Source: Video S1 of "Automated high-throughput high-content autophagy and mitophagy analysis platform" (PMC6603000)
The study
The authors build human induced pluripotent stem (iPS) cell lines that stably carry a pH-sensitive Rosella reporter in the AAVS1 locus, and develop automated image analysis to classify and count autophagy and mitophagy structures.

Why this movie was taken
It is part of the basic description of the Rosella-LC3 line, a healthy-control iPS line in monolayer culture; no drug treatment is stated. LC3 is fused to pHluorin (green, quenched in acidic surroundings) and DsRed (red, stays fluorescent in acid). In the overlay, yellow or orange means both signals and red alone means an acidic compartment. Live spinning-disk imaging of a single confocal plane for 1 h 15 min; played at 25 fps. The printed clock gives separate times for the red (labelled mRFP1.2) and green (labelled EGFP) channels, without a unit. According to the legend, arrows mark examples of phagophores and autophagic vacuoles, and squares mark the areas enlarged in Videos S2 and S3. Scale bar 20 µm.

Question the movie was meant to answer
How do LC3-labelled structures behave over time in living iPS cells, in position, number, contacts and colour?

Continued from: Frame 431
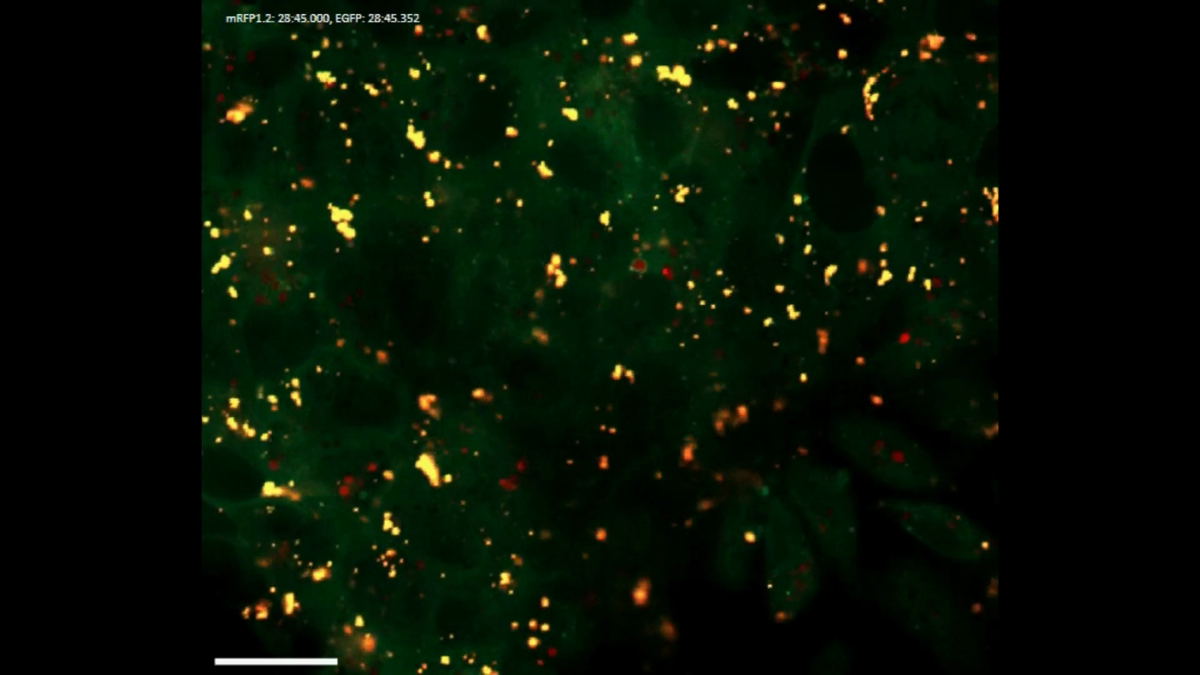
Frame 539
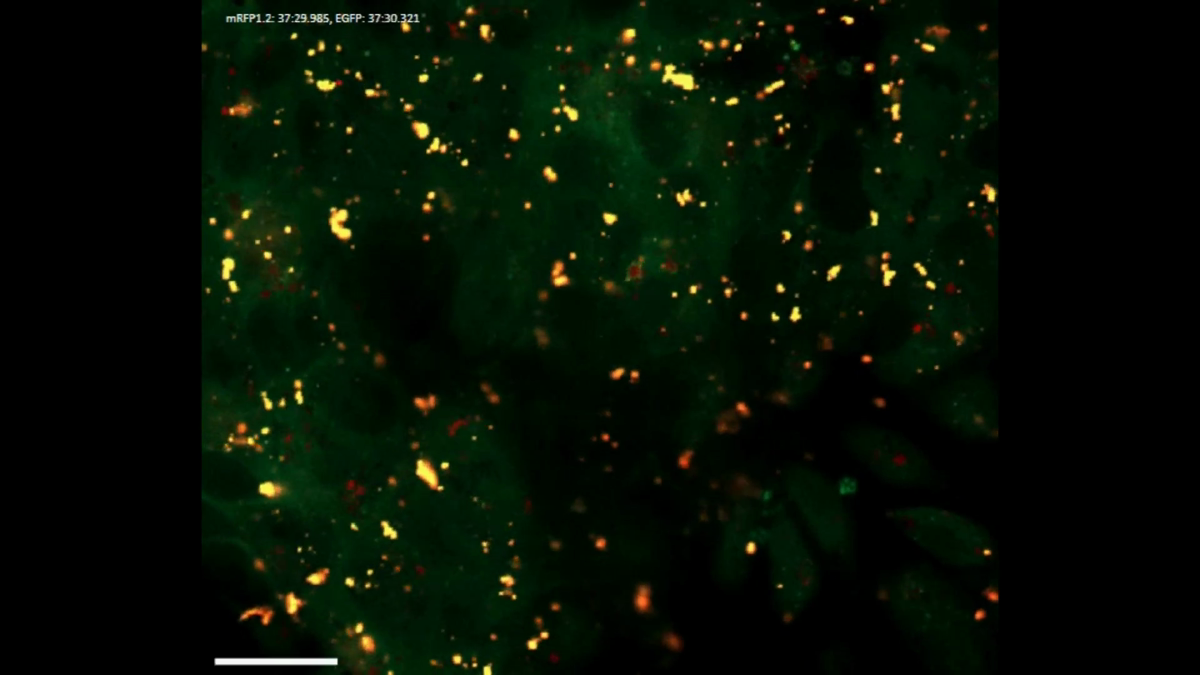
Over nearly nine minutes one cell completes chromosome segregation while the S3 cell aligns its chromosomes. In the first, the two LC3-excluding chromosome bands move from about 9 to 17.5 µm apart by 33 min, and the cell begins to narrow between them by about 37 min. The beaded dual-signal arc, about 7 µm long, lies along this cell's flank; it straightens by 31 min and breaks into separate puncta, so it was probably a chain of tethered bodies, not one growing phagophore. Cell reshaping could help pull it apart.

In the S3 cell a dark chromosome plate forms. By 37.5 min its two DsRed-only groups lie about 17 µm apart on opposite sides, so both prospective daughters could inherit acidic vesicles. The wedge-shaped cluster stays whole at the cell's margin. In other cells new autophagosome formation is repressed during mitosis while older LC3 puncta can persist about 30 min (PMC7138195), so puncta here need not be newly made.

Elsewhere, two bodies with weaker pHluorin lose both signals almost in place, which fits leaving the plane better than acidification, and dark gaps begin to open between cells. The ring with a DsRed-rich centre stays near its site, favouring a stable two-pH compartment over chance overlap.

At a spindle-shaped cell's tip, a pHluorin-rich body becomes prominent. Its signal resembles the diffuse LC3 pool, so it may be a cytoplasmic bleb or retracting edge rather than an autophagosome.

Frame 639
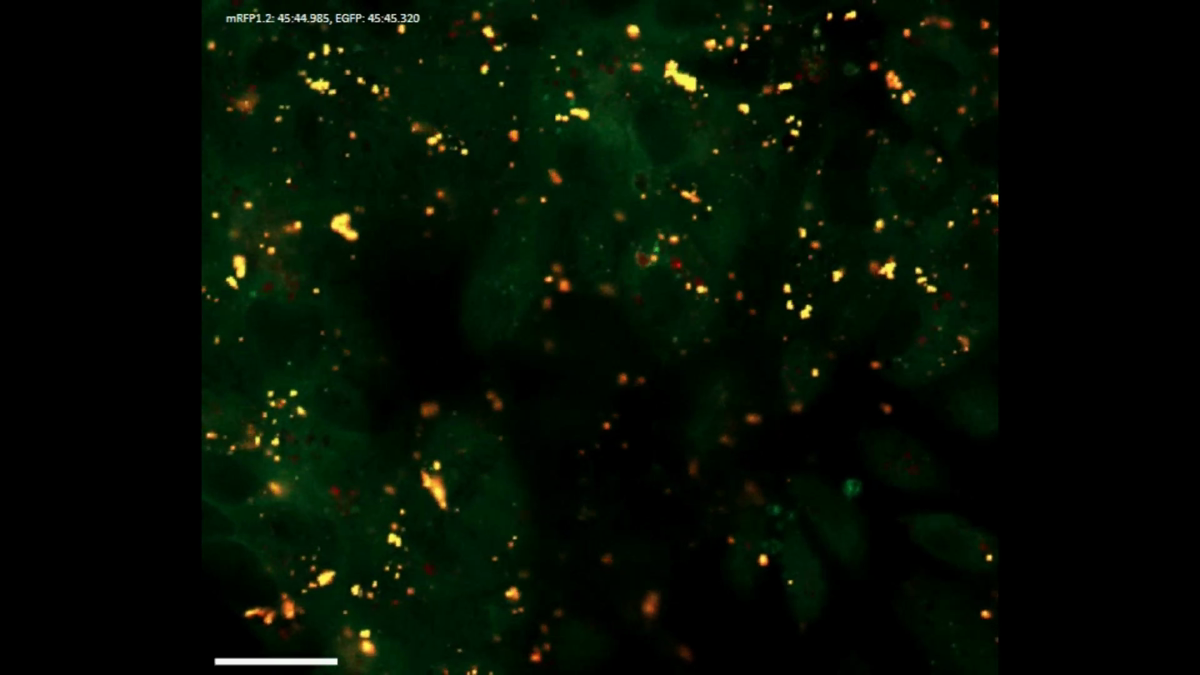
Over about eight minutes one cell divides its cytoplasm, and other cells keep their two-pH compartment. The furrow in the dividing cell narrows the waist from about 15 µm to about 5 µm by 43-45 min, while the dark chromosome bands become rounder, as expected when daughter nuclei re-form. Its dual-signal cluster lies on one side of the furrow and a few smaller puncta on the other, so the LC3 bodies in this plane are shared unequally. In the S3 cell the chromosomes remain in an undivided plate, and its acidic groups fade in this plane.

The ring with the DsRed-rich centre is distinct again by about 40.5 min, so its earlier irregularity was probably focus or tilt. A DsRed-only vesicle stays about 5 µm away without visible fusion. By 44 min the dark, rimmed vacuole is again clear about 12 µm from the ring, so the two still coexist.

Between them, one bright dual-signal body shifts toward relatively more DsRed, then fades almost in place. DsRed should persist in acid, so moving out of the confocal plane remains likelier than acidification.

Elsewhere, a C-shaped cluster about 5 µm long folds into a compact lobed mass by about 40.5 min, again favouring regrouping. A body with weaker pHluorin brightens against a dual-signal cluster by about 41.5 min and stays distinct for four minutes, suggesting tethering without mixing.

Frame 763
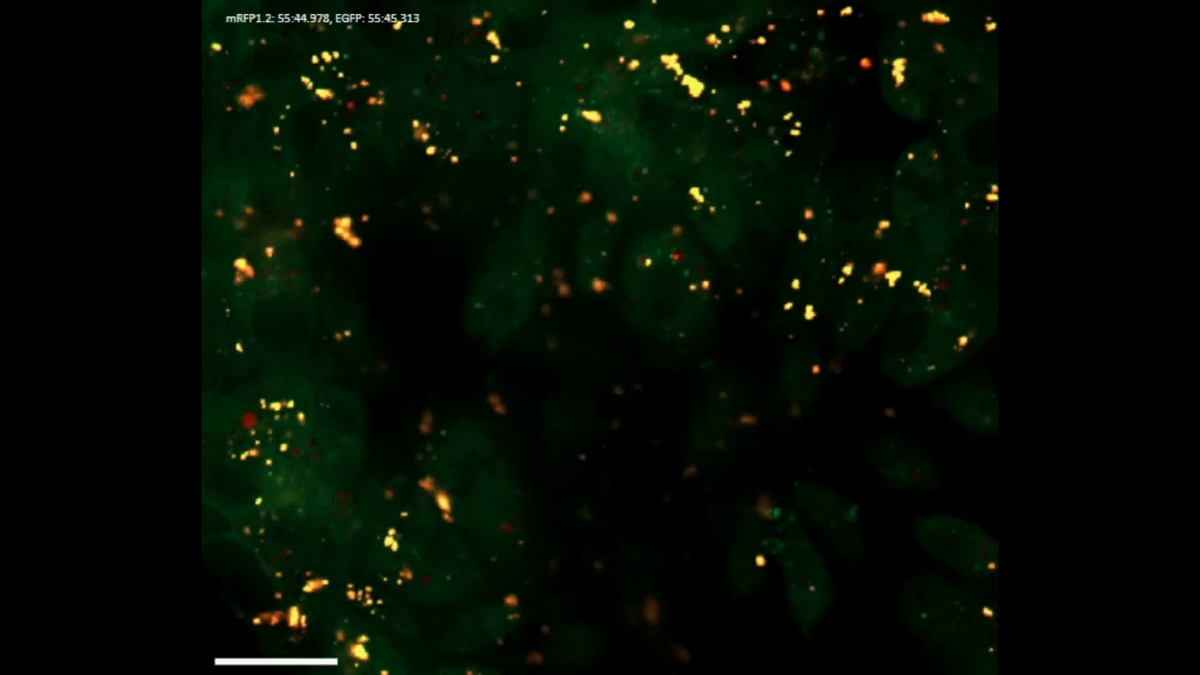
Over these ten minutes the dividing cell becomes two, and another cell presents the largest acidic compartment noted so far. From about 51.5 min a clear gap opens where the furrow was, leaving two rounded daughters; one carries the larger dual-signal cluster, the other only a few puncta in this plane. The S3 cell has still not separated its chromosomes.

Near a group of dual-signal puncta, smaller DsRed-only vesicles are present by about 49-50 min. A separate, faint one appears by 52 min, then brightens to a round body about 2.5 µm across. No dual-signal body turns into it, and neighbouring puncta keep both signals, so a large autolysosome entering the confocal plane is likeliest; merging of acidic vesicles is possible but unseen.

A nearby dual-signal body blurs and loses both signals, favouring focal exit over acidification. An elongated cluster loosens into a weaker-pHluorin part and a brighter one, again suggesting separable bodies.

The ring with the DsRed-rich centre is lost around 52 min and returns as a smaller, fainter disc at the same site from about 54 min, while its DsRed-only neighbour persists; passage through the plane explains this best. The pHluorin-rich body at the spindle-shaped cell's tip fades, returns ring-like near 54 min, then becomes irregular, favouring a dynamic bleb or edge.

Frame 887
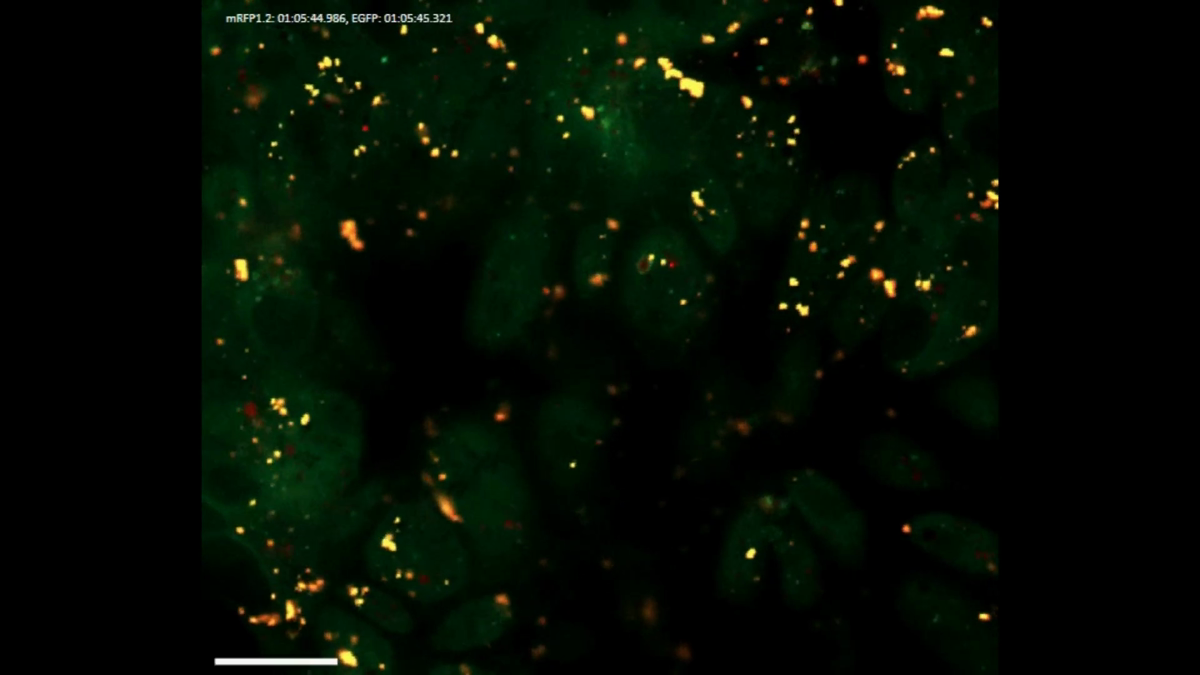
Through these ten minutes the cells keep their acidic and two-pH compartments stable and mostly exchange neighbours. The two new daughters stay apart, the dual-signal cluster remaining in one of them. The S3 cell still holds its chromosomes in one undivided band, and its remaining DsRed-only group, on one side of that band, is faint and intermittent.

The ring with relatively rich DsRed grows clear again by about 59 min and persists, ending about 4.5 µm from its DsRed-only neighbour with two dual-signal puncta between them. If it is the same body, its earlier fading was probably a focal exit, not collapse.

The large DsRed-only compartment varies in brightness but never regains pHluorin, as expected of a lasting autolysosome. Near a dark, probably nuclear area, a smaller DsRed-only vesicle brightens by 61 min and is gone a minute later, without any dual-signal body changing to match, so it probably crossed the plane.

One dual-signal body gains relative pHluorin by 58 min, then loses some by 65 min as neighbours do likewise; focus explains this better than maturation. The apposed pair seen since about 41.5 min still touches without mixing, favouring tethering.

The pHluorin-rich body at the spindle-shaped cell's tip fades after 62 min, consistent with a transient bleb.

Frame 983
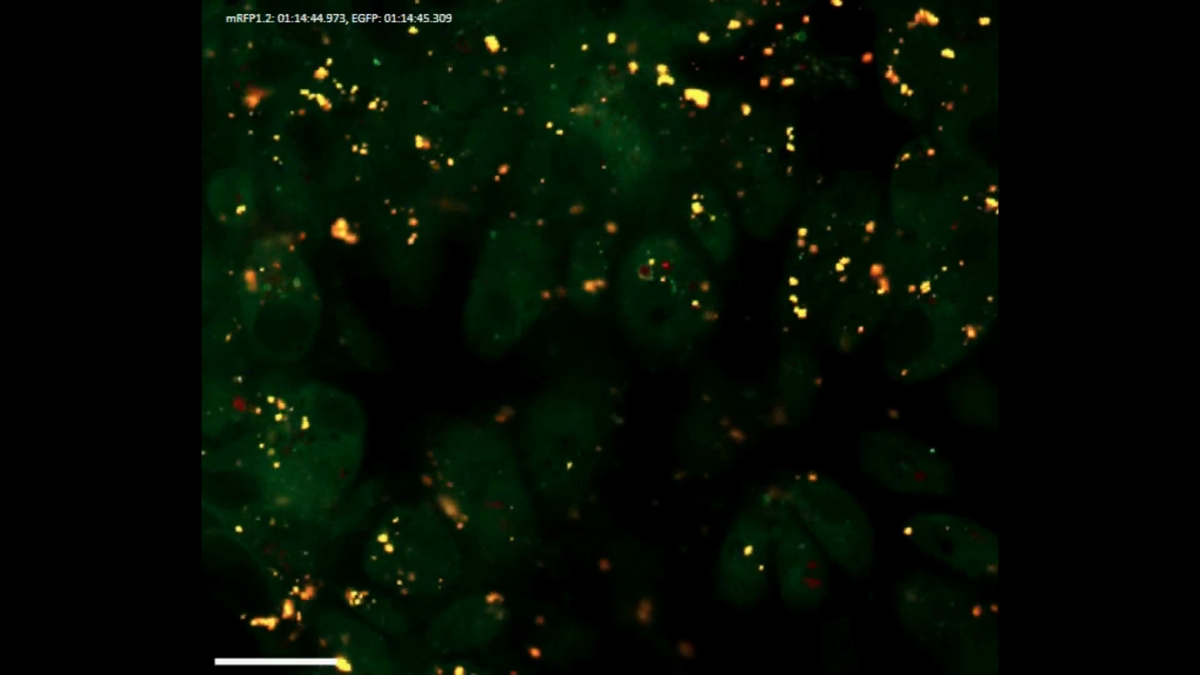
In the last nine minutes the two-pH compartment keeps both of its environments. The ring stays roughly 2 µm across, with a distinct pHluorin rim around a DsRed-rich centre that excludes pHluorin, so LC3 on the cytosolic face has not been lost. That fits the authors' name for it, an early autolysosome, though an LC3-decorated endolysosome remains possible. Its DsRed-only neighbour moves from about 4.5 to 3.5 µm away; dual-signal puncta remain nearby, with no visible fusion.

The S3 cell still has not separated its chromosomes, more than 50 min after its nucleus filled with LC3. Its DsRed-only group on one side of the chromosome band becomes clearer near 70 min, but no matching group is visible on the other side in this plane, so equal inheritance is not shown.

A nearby bright, elongated dual-signal cluster shows two parts by about 73 min, further supporting separable bodies. The large DsRed-only compartment remains acidic while shifting about 2 µm. In the wedge-like group of cells, a faint DsRed-only vesicle becomes visible by about 70 min and a pair is clear at the end, without a traceable dual-signal precursor.

Over 75 minutes, then, the bodies that can be followed keep their pH class and make reversible contacts, while one cell divides and another waits in mitosis. No autophagosome-to-autolysosome conversion is securely tracked, and autophagic flux remains unmeasured.

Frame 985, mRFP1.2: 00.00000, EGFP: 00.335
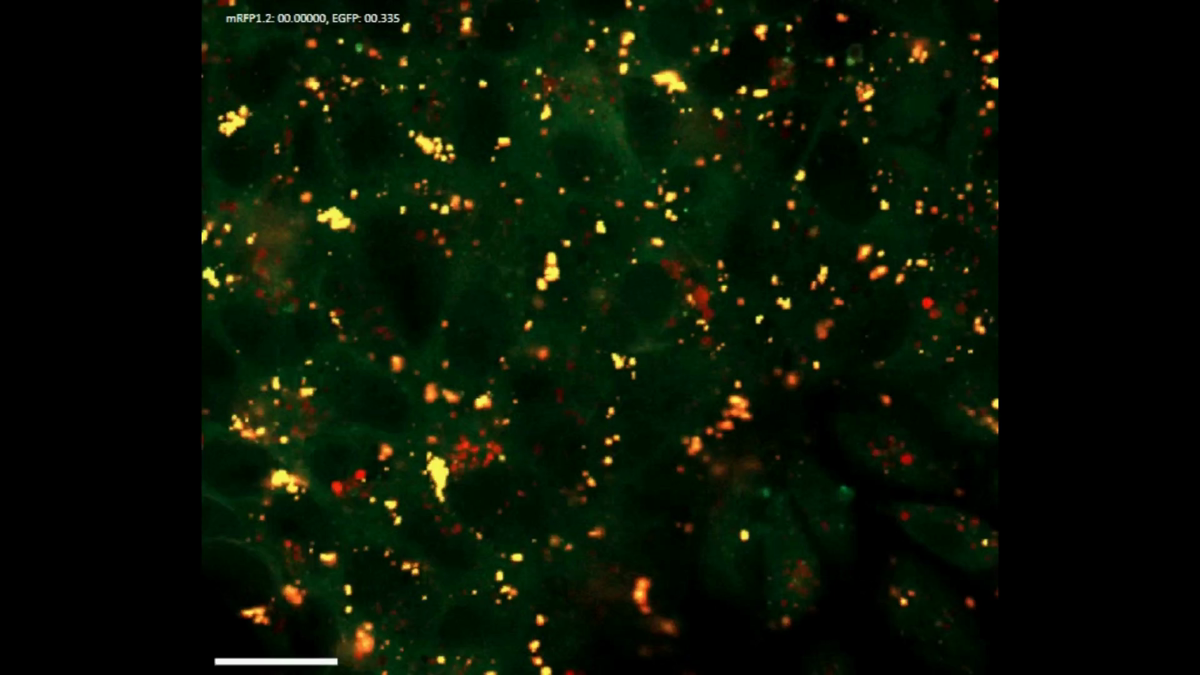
The clock returns to zero and the opening LC3 pattern reappears, so the movie has restarted: the cells have not regained their acidic vesicles. Set against the end, the restart shows the net change over 75 minutes. At first the diffuse LC3 pool is almost continuous between neighbours, the S3 cell still has an intact dark nucleus, and DsRed-only groups lie beside the wedge-shaped cluster and the large cluster near it. By the end, rounded cell profiles stand apart around dark gaps, puncta are sparser, the wedge has become a dimmer, elongated body, and the large cluster beside it and most of the acidic vesicles are absent from the plane.

Digestion or redistribution may contribute, but loss of cytoplasm, dual-signal bodies and acidic vesicles from the same area points more to cells retracting or doming, to mitotic rounding, or to focus drifting to another height. Bleaching alone would not open gaps.

The fall in DsRed-only vesicles cannot be read as autophagic clearance.

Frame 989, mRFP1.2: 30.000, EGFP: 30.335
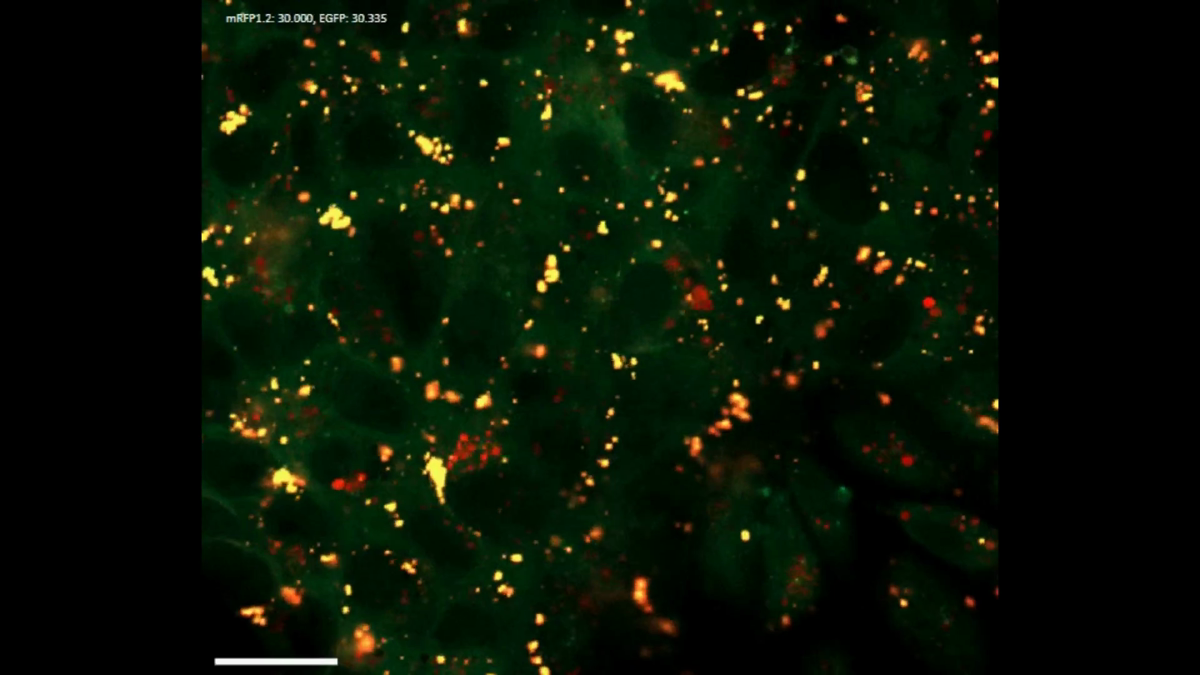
This is a replay of the opening 30 seconds, so it gives a second look at the same cells rather than an independent repeat. Already the acidic compartments move more than the dual-signal clusters, which keep their places, and no followed body switches pH class.

Beside the large cluster, a third DsRed-only vesicle brightens between the existing pair by 15 s. By 30 s the three form a short row, with the middle and one end dimmer. The third vesicle I described as joining by 5 min was therefore not the first to appear there, and these repeated appearances favour vesicles passing in and out of the plane over new acidification.

The DsRed-only group by the wedge-shaped cluster reshuffles within about 1-2 µm, while another, beside a probable nucleus, becomes more compact. Tethering or short motor-driven steps could do this; fusion is not resolved. The isolated DsRed-only vesicle barely moves, consistent with a pause before its later run.

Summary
These untreated iPS cells probably run basal autophagy, in which LC3 joins phagophores that close into autophagosomes, then fuse with lysosomes; acid quenches pHluorin but spares DsRed. From time zero, dual-signal bodies, DsRed-only vesicles and diffuse LC3 coexist. Dual-signal clusters mostly hold their places but loosen, curl and regroup, so many are probably tethered puncta rather than solid masses. DsRed-only vesicles move in bursts, including a roughly 5 µm run before 2.5 min. The cells also divide. One already has a chromosome plate early on, starts anaphase at about 27 min, separates its chromosomes by about 17.5 µm by 33 min, furrows from about 37 min and shows two daughters by about 52 min. In the S3 cell the nucleus fills with LC3 from about 15 min, as its DsRed-only group splits in two; a chromosome plate follows, still undivided at 75 min. A ring with a DsRed-rich centre appears at about 26.75 min and is seen, with short losses, to the end. From about 35 min dark gaps open between rounded profiles and LC3 bodies become sparser; retraction, doming, mitotic rounding or focal drift probably contributes. The clock then resets, and the opening 30 s replay.

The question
Partly answered. Position and contacts are clearest: DsRed-only vesicles travel while dual-signal clusters shift locally (00:00 to 07:45), touching bodies often separate or stay distinct (18:30), the ring leaves a touching DsRed-only vesicle (26:45 to 28:00), and acidic vesicles move to opposite sides of a mitotic cell's chromosomes (15:00 to 37:30). No fusion is demonstrated. Number is unclear: fewer bodies are in plane at 55:45, but cell gaps and one confocal plane prevent reading this as clearance. For colour, both pH classes persist, and small signal shifts occur, but no securely tracked body turns from dual-signal to DsRed-only. The arrows at 07:15 name stages without showing conversion, and no open phagophore cup is resolved. Flux would need volumetric tracking and lysosomal inhibition.

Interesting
First, the S3 cell splits its acidic vesicles as its nuclear envelope breaks down, and by 37:30 the two groups lie about 17 µm apart across the chromosome plate. The separation and mitosis are fairly certain; transport with the spindle poles is a guess, supported by RAB5 vesicles clustering at poles in other cells (PMC6163544). Later only one group stays visible in this plane. Image centrosomes and LAMP1 in volume through division, and perturb dynein or kinesin.

Second, the S3 cell keeps an undivided plate for over 50 min after its nucleus fills with LC3. Autophagosome formation is repressed in mitosis in other cells, and LC3 puncta are a poor readout then (PMC7138195), so its puncta may be leftovers from interphase. Whether the wait is normal or due to imaging light is unknown. Compare WIPI2 or ATG13 puncta in dividing and interphase cells at lower light dose.

Third, the ring with a DsRed-rich centre may carry LC3 on its neutral outer face and in its acidic lumen, as the authors' label of early autolysosome implies, or be an LC3-decorated endolysosome. Its lasting rim makes chance overlap unlikely; its identity is uncertain. Test with volumetric imaging, bafilomycin, lysosomal markers and correlative electron microscopy.

